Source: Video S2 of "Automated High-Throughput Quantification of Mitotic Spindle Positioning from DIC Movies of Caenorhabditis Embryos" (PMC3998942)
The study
The authors wrote ACT, an ImageJ macro that follows the two centrosomes (spindle poles) of dividing one-cell nematode embryos in DIC movies without fluorescent markers. It searches for smooth circular regions of low pixel variance within the granular cytoplasm, where yolk granules are visible.

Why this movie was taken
It is the macro's output for Video S1, a wild-type C. elegans N2 embryo, untreated. Single grey DIC panel, anterior left, posterior right. Everything coloured is drawn by the software: cyan/teal for the anterior centrosome, magenta/purple for the posterior. Circle: scanning circle; large square: analysis window; small filled box: search limits (boundary box). BB and SC are the relative box height and circle diameter. A black line joins the detected positions, with their distance in µm; the bracketed numbers appear to be coordinates. Images every 0.5 s; printed clock 80.5 to 211.5 s, its zero not explained. The paper's stated resolution is 0.129 µm/pixel; no scale bar.

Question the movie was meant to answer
Where is each centrosome over time during this mitosis, and do the software's marks stay on the centrosomes?

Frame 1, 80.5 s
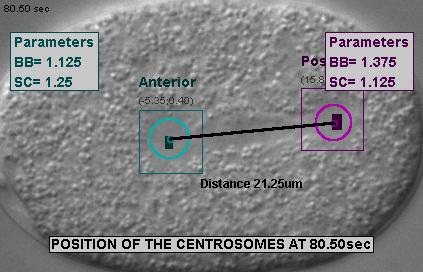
This is the one-cell *C. elegans* embryo building its first, unequal division. Its spindle has two poles, each a centrosome whose pericentriolar material and dense microtubules exclude yolk granules, which is why the poles look smooth in DIC and need no label. In this embryo, earlier work shows that PAR polarity enriches GPR-1/2 at the posterior cortex. There, with Gα and LIN-5, it anchors dynein, which pulls on astral microtubules. The stronger posterior pull displaces the spindle, helps stretch it in anaphase and makes the poles swing from side to side. The cleavage plane follows the spindle, giving a larger anterior AB and a smaller posterior P1. Tracking both poles tests whether these motions can be measured without markers.

The spindle already appears to be elongating in anaphase: its poles are 21.25 µm apart, well beyond the usual metaphase length, though the chromosomes cannot be resolved. If the coordinates are µm from the cell centre, the anterior pole lies 5.35 µm in front of it and the posterior pole nearly 16 µm behind, so the displacement has happened. A granule-poor band joins the poles, and both marks lie on smooth zones. The axis tilts slightly, possibly from rocking, which one frame cannot show. No furrow has formed.

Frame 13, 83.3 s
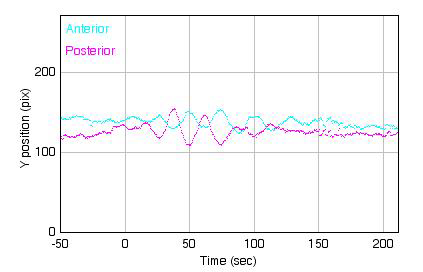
The embryo's spindle rocks during anaphase, then settles. The frame is now the tracker's graph of the whole recording, so it shows no new embryo image at 83 s. After modest early drift, the posterior pole swings strongly from about 25 to 80 s, with a period near 24 s and a peak-to-peak range of about 45 pixels (6 µm). The anterior pole swings roughly half as far and largely in antiphase, so the spindle pivots. Its tilt at 80.5 s, just after the posterior extreme near 74 s, was therefore rocking.

The companion distance trace rises from about 90 pixels before 0 s to nearly 200, which supports anaphase and suggests that zero lies near its onset. In other work, opposing cortical dyneins compete while microtubules provide a restoring force; more active posterior pullers fit the larger swings. The decay probably reflects changing dynein activity or engagement. Scattered points around 150–170 s may be tracking jumps as the centrosomes become harder to recognise.

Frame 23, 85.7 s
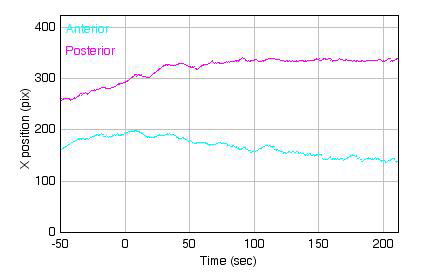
The embryo first moves its spindle toward the posterior, then stretches it. This is again a graph of the whole recording, now along the cell's long axis, so it does not show the embryo at 85.7 s. From −50 to 0 s both poles travel posteriorly by about 4 µm and end at their starting spacing, but not in step. The anterior trace makes most of its shift in the first 15 s, whereas from −35 s the posterior pole advances 3.3 µm and the anterior only about 1.2 µm. The fast opening shift of one pole alone may be partly the tracker settling. The later excess at the posterior is what stronger posterior pulling should give: it drags the whole spindle, probably still linked by sister chromatids, and begins to lengthen it slightly.

From about 0 s the poles part faster. The anterior pole follows posteriorly until about 8 s, then turns back. The posterior pole reaches most of its final position by 35–45 s, with brief pauses and reversals, whereas the anterior pole drifts forward by nearly 8 µm until the end. Late elongation is therefore mostly anterior movement. Anterior cortical pulling is its likelier driver, since cutting experiments show that the midzone of this embryo acts mainly as a brake (PMC5192431), while forces on the posterior pole probably balance near the cortex. The spindle's midpoint ends posterior to where it began, so the asymmetry persists.

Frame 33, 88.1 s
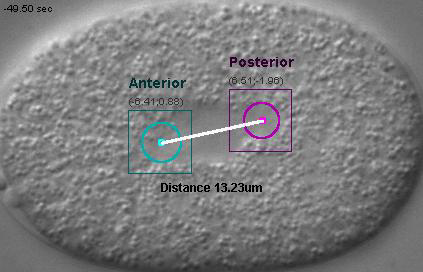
The embryo's spindle is compact and lies near the cell centre here, before its posterior displacement and anaphase stretch. The printed clock reads −49.5 s, so playback has returned to an earlier stage, 130 s before the first image. The marked poles are 13.23 µm apart, with their midpoint almost at the cell centre, whereas at 80.5 s they were 21.25 µm apart with the midpoint about 5 µm posterior. A broad granule-poor zone between the marks is probably the spindle and former pronuclear region, consistent with prometaphase or metaphase, though chromosomes are unresolved. The axis is tilted about 12° and no furrow is present. Cohesion between sister chromatids probably still resists outward pulling.

The posterior mark sits on smooth cytoplasm, but the anterior mark lies at the tapering, partly granular front edge of the zone, so it may not yet be centred on the centrosome. If so, 13.23 µm overstates spindle length and the true midpoint is already slightly posterior of centre.

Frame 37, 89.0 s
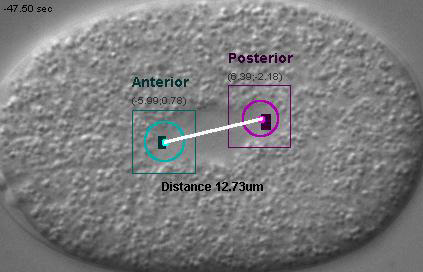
The embryo's spindle holds essentially still over these 2 s: the granule-poor zone keeps its place and shape, the tilt stays near 12–13°, and no furrow appears. Cohesion between sister chromatids probably still resists outward pulling, while cortical forces on the two poles remain roughly matched.

The measured pole spacing falls from 13.23 to 12.73 µm, but the spindle is probably not shortening. The anterior mark supplies most of this loss, advancing posteriorly by a uniform 0.10–0.11 µm every half second while sitting at the edge of its search box. A centrosome would rarely move so evenly, and 0.2 µm/s is much faster than the slow metaphase displacement known from other work. The macro is more likely stepping from granular cytoplasm toward the smoother centrosome or spindle region, as far as its limits allow. The posterior mark jumps 0.4 µm inward and then mostly returns, so that is jitter. This strengthens the tracker-settling explanation for the early anterior shift.

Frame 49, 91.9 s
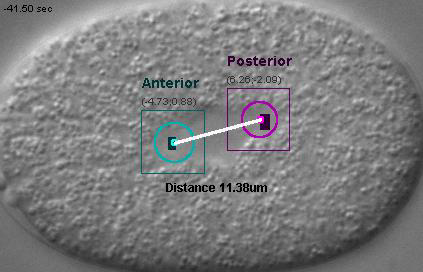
The embryo's spindle still holds its place, with no sign yet of sustained posterior displacement. The granule-poor zone keeps its position and outline, and the posterior pole ends within about one pixel (0.13 µm) of its starting point along the axis after a small excursion and return. Pulling on the two asters probably remains nearly balanced, with the spindle's chromosomes still linking its halves.

The printed pole spacing drops from 12.73 to 11.38 µm, but almost all the loss comes from the anterior mark, which keeps advancing at 0.21 µm/s. Its surroundings have become as smooth as those of the posterior pole, so it now lies inside the granule-poor zone. A shortening spindle should draw that zone inward too, and it does not, so the macro is probably still approaching the true centrosome. The apparent midpoint shift and slightly steeper tilt follow from this. The spindle is therefore probably close to 11 µm long throughout, with its midpoint already slightly posterior of the cell centre.

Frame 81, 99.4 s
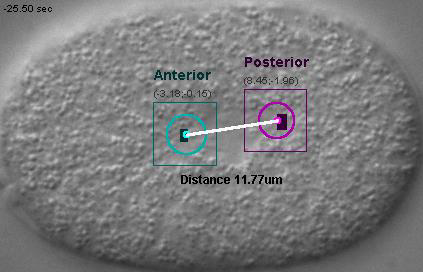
The embryo has now begun moving its spindle toward the posterior, almost as a unit. Over 16 s on the printed clock, the posterior pole travels 2.2 µm and the anterior mark 1.6 µm the same way. The granule-poor zone moves with them, its rear edge by nearly 2 µm and its front edge by about 1.3 µm, while the cell outline stays put. Pole spacing changes only from 11.4 to 11.8 µm, so sister chromatids probably still hold together and the stronger posterior pull probably drags the whole spindle.

The posterior pole leads, setting off at about −40 s, whereas the front edge of the zone follows from about −37 s. The anterior mark's first micrometre, at its old uniform pace until about −36 s, is therefore probably partly tracker settling. The movement is uneven: it slows between about −33.5 and −28 s, then both poles step 0.5–0.65 µm together. Variable dynein engagement could explain this, though so few positions cannot show it.

The anterior mark also shifts sideways by 0.8–0.9 µm in the last second, flattening the tilt from 13° to 9°. The granules change pattern and blur at the same moment, so this is a brief focus change and not a spindle pivot. The mark's uniform advance has ended, so 11.8 µm is the better estimate of pre-anaphase spindle length.

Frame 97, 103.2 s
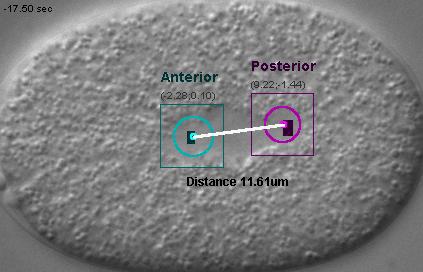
The embryo keeps carrying its spindle toward the posterior as a unit, with no sign of anaphase stretching yet. In 8 s on the printed clock, the posterior pole moves 0.77 µm along the cell's long axis and the anterior pole between 0.5 and 0.9 µm, depending on whether its last half-second jump is counted. The midpoint therefore travels at roughly 0.08–0.10 µm/s, close to its earlier pace. Pole spacing stays near 11.6–11.9 µm, so the chromosomes probably still link the two halves while stronger posterior cortical pulling moves the assembly.

The posterior pole also drifts about 0.5 µm toward the long axis, reducing its offset. Unequal pulling across that axis or microtubule centring forces could cause this; it is not yet an oscillation. A sharper granule border beside the posterior half probably marks yolk excluded by spindle microtubules.

The anterior mark jumps back within 1.5 s as focus returns, restoring a tilt of nearly 12°, and the axis then levels to about 8°. That slow levelling, made by both poles nearing the midline, is the real change in orientation.

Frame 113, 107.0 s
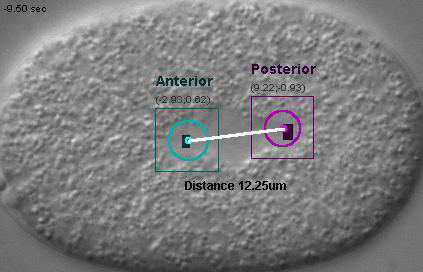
The embryo's spindle pauses in its posterior advance and still shows no sustained anaphase stretching. Over 8 s on the printed clock, the posterior pole shifts by no more than 0.25 µm along the cell's long axis and ends where it began, so pulling and restoring forces on it may be briefly balanced. The granule-poor zone between the poles persists without obvious lengthening.

Pole spacing rises from 11.61 to 12.25 µm, but nearly all the gain comes as the anterior mark jumps 0.7 µm forward in the first 1.5 s; spacing then peaks at 12.54 µm and eases. Anaphase should give continued growth, so this is probably tracker repositioning or a brief anterior tug; the front edge of the granule-poor zone does not move to match it.

The axis tilts from about 8° to 10°, then returns to 7° as both poles move toward the midline, the posterior by 0.5 µm in 1.5 s. This could be a small pivot from fluctuating lateral pulling, but is not yet sustained rocking.

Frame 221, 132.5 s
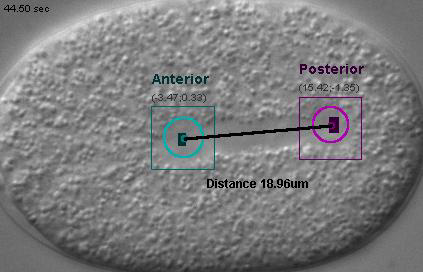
The embryo has entered anaphase: its spindle is stretching and rocking at once, so sister-chromatid cohesion has probably been lost. Over 54 s on the printed clock, pole spacing grows from 12.25 to 18.96 µm. The posterior pole advances 6.2 µm, as expected if posterior cortical dynein pulls harder. The anterior pole ends only 0.5 µm further forward, but it has reversed: it first follows posteriorly by about 1.2 µm until 8 s, then moves 1.8 µm forward. Both poles therefore drive the later stretch. Elongation nearly stalls at about 17.5 µm from 29.5 to 38 s, then resumes partly through anterior movement.

Rocking builds from small swings near 0 s. From 26.5 to 38.5 s the posterior pole swings 4.7 µm across the long axis, while the anterior pole swings 2.1 µm the opposite way. The spindle therefore pivots, tilting about 12° one way, then 10° the other, before swinging back. The 12 s half-cycle fits the 24 s period of the graph. The lengthened granule-poor band tilts with the poles, so this is real spindle movement. Yolk granules in the posterior half move in time with it, sliding in opposite directions along the two sides of the cell, so the rocking pole drags the cytoplasm around it. Competing dyneins on opposite cortices, with microtubules as a restoring spring, probably drive the rocking. No furrow has appeared.

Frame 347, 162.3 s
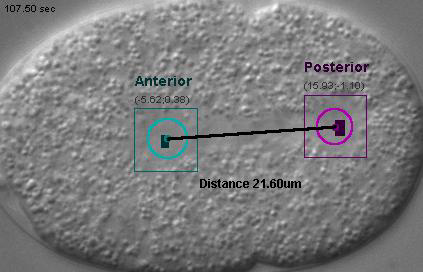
The embryo rocks its spindle at full strength, then calms it and starts cytokinesis. Until about 80 s the posterior pole keeps swinging 4.5–6 µm across the long axis, and the tilt runs from 16° one way to 5° the other and back. Over the last 24 s it swings only about 1.5 µm, probably as cortical pulling wanes, while the anterior pole, still mostly in opposition, swings 2.7 µm and now rocks more than the posterior.

The cortex first dents on one side at about 87 s and on the other by 90–93 s on the printed clock, 7–8 µm posterior of the cell centre. As the dents become shallow furrows they shift anteriorly to about 6 µm by 107.5 s, approaching the midpoint between the poles (5.2 µm). In other work, asters and midzone can each induce furrowing through RhoA (PMC9799973), and anterior-directed cortical flow accompanies cytokinesis, so either a second spindle signal or such flow could move the furrow. The off-centre furrow should give a larger AB and a smaller P1.

Since 44.5 s the anterior pole has moved 2.2 µm forward and the posterior pole only 0.5 µm back, supporting mainly anterior late elongation. Marked spacing peaks at 23.4 µm and falls to 21.60 µm, mostly through the anterior mark, but the front of the granule-poor band does not retreat. The spindle is therefore probably not recoiling; the macro is losing the centre of a spreading centrosome.

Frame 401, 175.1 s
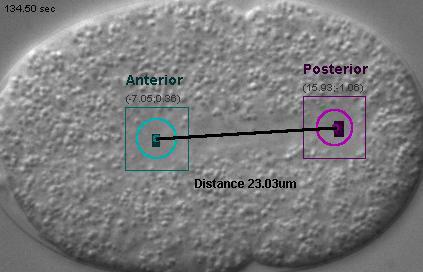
The embryo constricts its cortex slowly while the spindle makes little net gain in length. Pole spacing rises from 21.60 to about 23 µm over 27 s on the printed clock, which only regains the earlier peak. The anterior mark accounts for the net gain, moving 1.4 µm forward while the posterior pole ends where it began along the long axis. The front of the granule-poor band advances by less than 1 µm, so part of this is probably the mark returning to the centrosome.

Residual rocking continues: the anterior pole ranges over about 2.2 µm sideways and the posterior about 1.2 µm, mostly in opposition. Cortical pulling has probably weakened on the posterior side without ceasing.

Both furrow notches are sharper, and the cortex beside them bulges more, as expected from a tightening actomyosin ring, though ingression is still shallow. The notches continue to move anteriorly, from about 6 to 5–5.5 µm posterior of centre, and come within a micrometre of the pole midpoint (4.4 µm). Granules beside the posterior cortex drift about 1 µm the same way, as in the anterior-directed cortical flow known from this cytokinesis (PMC9799973), so the flow probably carries the furrow. The granule-poor band still spans the future division plane, so the ring has not reached the midzone.

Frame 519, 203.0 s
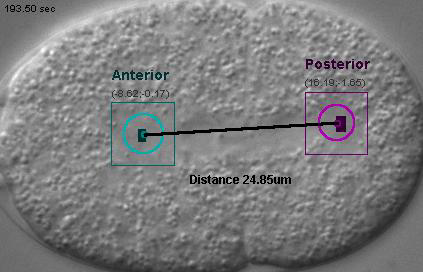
The embryo is now in late cytokinesis: its rocking has largely died away while the cortex folds inward. Over 59 s on the printed clock, the cleft deepens on both sides, and faint lines run inward from the notches, probably the membranes of AB and P1 coming to lie side by side behind a closing actomyosin ring. Granules beside the posterior cortex keep drifting anteriorly, by 1–3 µm, but the furrow itself moves by only about half a micrometre, to nearly 5 µm posterior of centre. It lies about 1 µm behind the pole midpoint (3.8 µm), so the division remains unequal. The granule-poor band still crosses the division plane, so separation is incomplete.

Pole spacing rises from 23.03 to about 24.8 µm, almost all from the anterior pole, and the front of the granule-poor band advances by a similar 1.5–2 µm. The anterior aster has therefore moved or spread forward. In the last 24 s each pole ranges only about 0.7 µm sideways, fitting waning cortical pulling.

Both marks now jump: the anterior by 1.4 µm along the axis within 1.5 s near 153 s, and the posterior by up to 1 µm sideways between single images from about 150 to 167 s. The macro is probably losing a sharp centre, since pericentriolar material expands and disintegrates at mitotic exit, the posterior spreading across the cell's short axis (PMC5829501).

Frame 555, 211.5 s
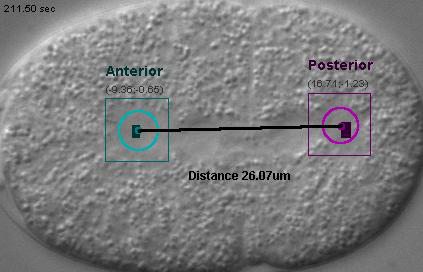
The embryo is still in cytokinesis when the recording ends, with AB and P1 not yet visibly separated. Over 18 s on the printed clock, the faint line from one furrow becomes clearer and now runs almost to the granule-poor band, while the opposite fold stays shorter. The ring is probably closing asymmetrically, as known from other work on this zygote. The band still crosses the division plane, so the midzone probably remains between the separating chromosome sets. The furrow stays nearly 5 µm posterior of centre, keeping AB larger.

Whether the spindle still elongates is uncertain. Spacing climbs from 24.85 to 25.79 µm, falls to 24.55 and returns to 26.07 within 6 s, as both marks jump along the axis (anterior 0.9 µm, posterior 0.65 µm) without the band stretching or recoiling to match. The macro is probably choosing among smooth patches around spreading, disassembling centrosomes, so its marks follow the polar regions but no longer give reliable centres. The small tilt changes are likewise not clear rocking.

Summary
The one-cell embryo divides unequally because, as earlier work shows, PAR polarity lets cortical dynein pull harder on the posterior aster. Times are from the printed clock; the embryo sequence starts at −50 s, after one still and summary graphs. Until about −40 s the spindle held its place, near 11 µm long. It then moved posteriorly almost as a unit, staying near 11.5–12.5 µm until about −10 s, probably because sister chromatids still held it together. It then stretched, consistent with anaphase onset near 0 s, though chromosomes were not resolved. By 44.5 s it measured 19 µm, and the poles rocked in opposition with a period near 24 s, strongest at about 25–80 s. Competing cortical pullers and a microtubule restoring force probably cause this. As rocking waned, the anterior pole supplied most further elongation. The cortex first dented at about 87–93 s, 7–8 µm posterior of centre, and the furrows shifted to about 5 µm as they deepened, setting up a larger AB and smaller P1. At 211.5 s cytokinesis was unfinished.

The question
The movie answers this partly. Both centrosomes are followed well from about −33 to 95 s: the posterior pole moves backward and swings, and the anterior pole counter-swings. The granule-poor band tilts and lengthens with the marks, and the unmarked recording of the same embryo (Video S1) shows the same band movement, so the motion is real. One exception is a focus change at about −26 to −24.5 s, when the anterior mark hops sideways by 0.8–0.9 µm. Marks fail at both ends. From −49.5 to about −41 s, and perhaps to −36 s, the anterior mark creeps inward uniformly from the partly granular front edge of the spindle zone, at its search limit, while that edge stays still. From about 100 to 112 s the anterior mark wanders back nearly 2 µm without the band retreating. After about 150 s marks jump 0.65–1.4 µm without matching band movement. They then locate polar regions, not precise centres. Without a centrosome label, accuracy cannot be verified independently.

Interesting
1. The poles hand over elongation. From about −10 to 44.5 s the posterior pole moved 6.2 µm while the anterior pole went 1.2 µm posteriorly, reversed at about 8 s and ended 0.5 µm further forward. Later the anterior moved almost 6 µm and the posterior about 1.3 µm. Posterior pulling may saturate near the cortex while anterior pulling continues; the midzone of this embryo is known mainly as a brake (PMC5192431), so a loosening brake could also contribute. I am fairly sure of the pattern, not its cause. Midzone laser cutting and GPR-1/2 depletion would test it.

2. The furrow moves after it forms. It begins 7–8 µm posterior, about 2 µm behind the pole midpoint, and shifts anteriorly to about 6 µm at 108 s and 5 µm by 135–165 s, while granules beside the posterior cortex drift anteriorly. Anterior-directed cortical flow is known in this cytokinesis (PMC9799973) and may carry it; a later midzone signal could also re-centre it. I am fairly sure of the shift, to within about 0.5 µm, but not its cause. Imaging labelled myosin and midzone together, with and without centralspindlin, would separate these.

3. Rocking drags the cytoplasm. At about 20–80 s granules in the posterior half swing in time with the posterior pole, and beside the two cortices they slide about 2.5 µm along the cell in opposite directions. Granules themselves move, so this is not merely a shifting exclusion boundary, and I am confident of it. Whether the viscous load helps set the rocking period is a guess; altering cytoplasmic viscosity while tracking the poles would test it.

